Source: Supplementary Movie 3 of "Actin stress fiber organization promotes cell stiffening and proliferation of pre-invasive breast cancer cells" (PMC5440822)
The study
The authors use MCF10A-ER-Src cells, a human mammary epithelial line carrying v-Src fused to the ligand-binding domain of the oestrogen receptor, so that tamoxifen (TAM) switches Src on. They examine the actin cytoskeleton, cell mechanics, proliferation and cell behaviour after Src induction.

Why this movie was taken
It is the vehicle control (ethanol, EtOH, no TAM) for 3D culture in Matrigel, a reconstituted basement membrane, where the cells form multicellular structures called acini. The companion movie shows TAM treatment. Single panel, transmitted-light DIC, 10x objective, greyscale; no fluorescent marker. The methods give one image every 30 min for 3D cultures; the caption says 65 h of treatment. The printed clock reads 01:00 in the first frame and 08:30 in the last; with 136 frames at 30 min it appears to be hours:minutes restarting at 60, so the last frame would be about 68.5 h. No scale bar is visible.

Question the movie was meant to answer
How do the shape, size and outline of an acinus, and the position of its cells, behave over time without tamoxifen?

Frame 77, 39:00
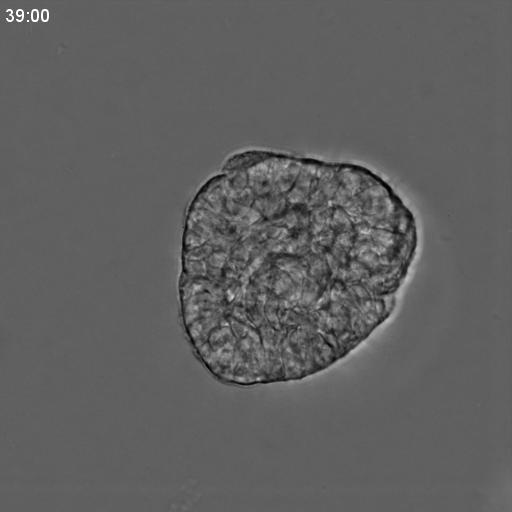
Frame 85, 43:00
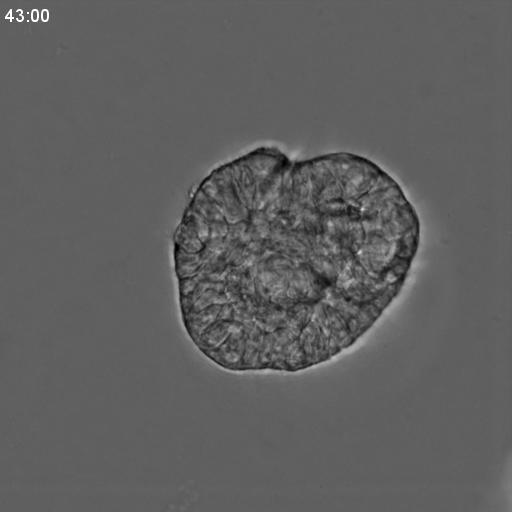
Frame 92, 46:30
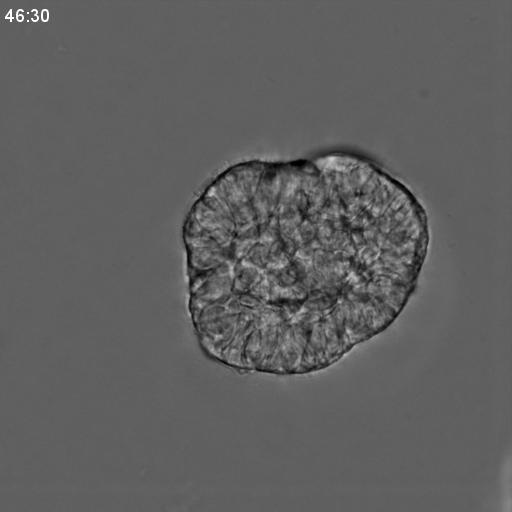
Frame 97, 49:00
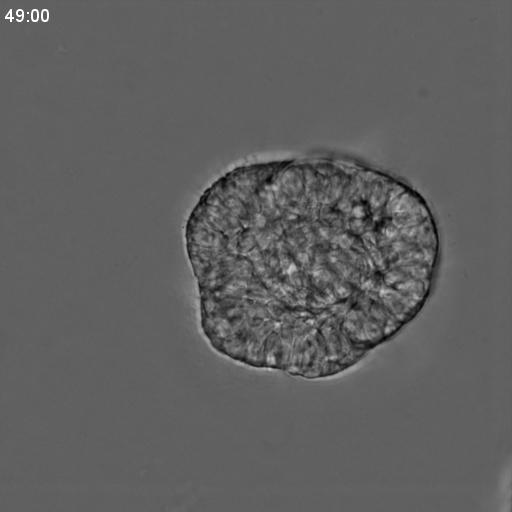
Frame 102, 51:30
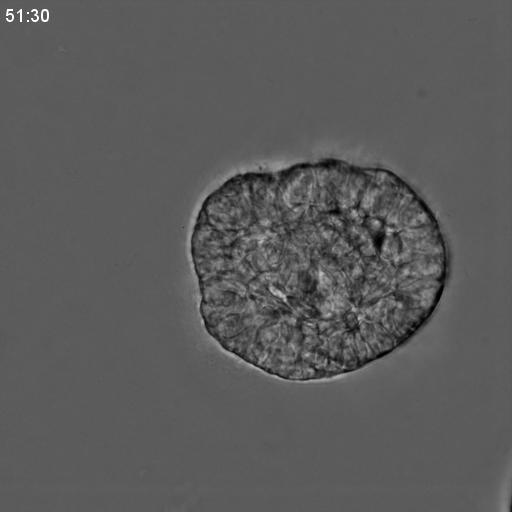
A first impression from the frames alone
One site on the upper flank deforms again and again for over 30 h. The notes treat these events one by one, but knob (34:30), cap (39:00), sharp notch (43:00), pale bulge (46:30), step (53:00-57:30), cleft (second 01:00-01:30) and inward seam or boundary (second 02:30 and 08:30) all lie on nearly the same stretch of margin, while the opposite upper shoulder stays much smoother. Independent random fluctuations would be expected to spread round the surface. The site may carry a lasting local defect, such as thinned basement membrane, weak junctions, high contractility or a proliferative cluster. In-plane turning of roughly 20 degrees and focus changes mean the cells need not be the same ones.

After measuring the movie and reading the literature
No special weak spot shown on the acinus
The upper edge of this one untreated ball of breast cells really does bulge and fold during the second half of the movie, but slow folds also form on its left and lower-left edges, and the apparent clustering at the top is no greater than chance.

What could not be tested comes first. There is one ethanol-treated acinus, one optical plane and no marker, so neither replication, cell identity nor a basement-membrane, junction or myosin cause can be checked. The decisive test that could be run, whether the events cluster more than chance, came out against the claim.

The source paper presents control acini as spheres that do not extrude cells after Src is left off. The first reader saw several outline events on the upper flank and suggested a lasting defect.

The events are real: a knob (frames 68-73), a cap (74-79), a notch (82-87), a pale bulge (90-95), a step (102-116), a second notch (118-122) and an internal seam (about 123-136). I traced the rim in every frame and mapped curvature against angle and time.

The upper flank is indented in most later frames: 93% have a concavity within 15 degrees of one angle. But the left flank scores 87%, and folds as deep or deeper occur at 172 degrees (frames 25-47) and 235 degrees (114-136). Of 19 tracks after frame 68, the fullest 40-degree window holds five; chance gives 5.2. Other shuffles give p = 0.11 to 0.80. Net rotation is small. The test would catch strong recurrence (83% power) but not mild recurrence (21%).

Nor are these many repeats. Two long tracks, about 70 to 100 degrees (frames 71-98) and 116 degrees (100-125), carry most of the signal, with a shallow interval at frames 99-100.

One measurement complicates my own reading. Focus jumps at frames 45, 64, 71, 92 and 117. Without time smoothing, 9 of 28 tracks start within two frames of such a jump (p = 0.053); with smoothing, 7 of 28 (p = 0.25); ends show no excess. So some features, notably the second notch, may have been exposed by refocusing. The knob, first notch and step change between jumps.

The simplest account is a lobed acinus (projected area +55%) with a few slow grooves crossing the section. Grooves and durations are seen; that they separate 3D lobes or result from growth is inferred. Rim texture is near chance matching within two hours, so cells cannot be followed.

No figure or supplement checked describes these outline dynamics. The nearest opened work covers clefts in mammary buds and local forces of MCF10A acini. What remains is a modest point: this one control acinus is not a smooth, static sphere. A privileged site is not shown.

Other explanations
1. Lasting local defect (thin basement membrane, weak junctions, contractility, proliferative cluster): about 0.1. Tests needed and not possible here: cell tracking, membrane/myosin markers, more acini. For: upper flank indented in 93% of frames, little net rotation. Against: 5 of 19 tracks is the chance level; left-side grooves are as deep.
2. One groove with changing appearance (a version of the best explanation, overlapping with it): about 0.3. For: tracks nearly abut in time, upper margin mostly indented. Against: concavity is about -1.0 at frames 99-100, after -4.7 at frame 98, and reappears some 15-40 deg away; a 93 deg notch coexists with the 116 deg step at 118-124.
3. Refocus or out-of-plane rolling bringing different features into section: about 0.3 as a substantial contributor (overlaps with the above). For: steps at 64, 71, 92, 117; starts near them 9 of 28, p = 0.053 unsmoothed; the second notch begins at 117-118; the pale bulge is brightest around the 92 step. Against: p = 0.25 with smoothing; track ends show no excess (p = 0.58 and 0.83); the knob, notch (82-87) and step (102-116) evolve between steps and the bulge rises from frame 89, before the 92 step.
4. Pure segmentation, drift or splice artefact: under 0.05. Events are visible by eye; background drift is within about 2.3 px per 2.5 h at sampled frames.

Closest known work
Nearest opened: PMC10112963 (passages): mammary buds in 3D culture flatten and cleft, with cells slowing in the nascent cleft. Same: localised clefts in mammary epithelium. Differs: bifurcating buds with cell tracking; ours is an MCF10A acinus with no tracking.
PMC8070162 (passages): MCF10A acini locally pull and push on their substrate, with oscillatory force; local basement-membrane disruption precedes exit. Differs: force readout, pro-invasive conditions.
PMC8394122 (passages): local hot spots of actin microspikes and stress at MCF10A acini. Differs: micrometre scale, contact plane.
PMC4684506 (passages): basement-membrane mechanics of MCF10A acini; laminin becomes inhomogeneous after collagenase. No outline recurrence.
Left as new: at most a description that one control acinus has slow, lobed outline changes. No fixed-site claim survives.

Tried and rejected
A texture-threshold mask sat outside the rim and smoothed notches; replaced by a dark-rim path. Gel-fixed position of the notch: too scattered to claim. Following cells by patch matching failed by about 2 h. Frame 100 was suspected as a splice, but is a brightness step. Two main permutation statistics plus a count, four thresholds, and a synthetic positive control: none supports clustering; the lowest p is 0.11 after frame 68, and 0.09 for the whole movie, where the top window is the left flank (about 185-190 deg), not the upper one. Focus-step test added on review. Replication is impossible with one EtOH acinus.

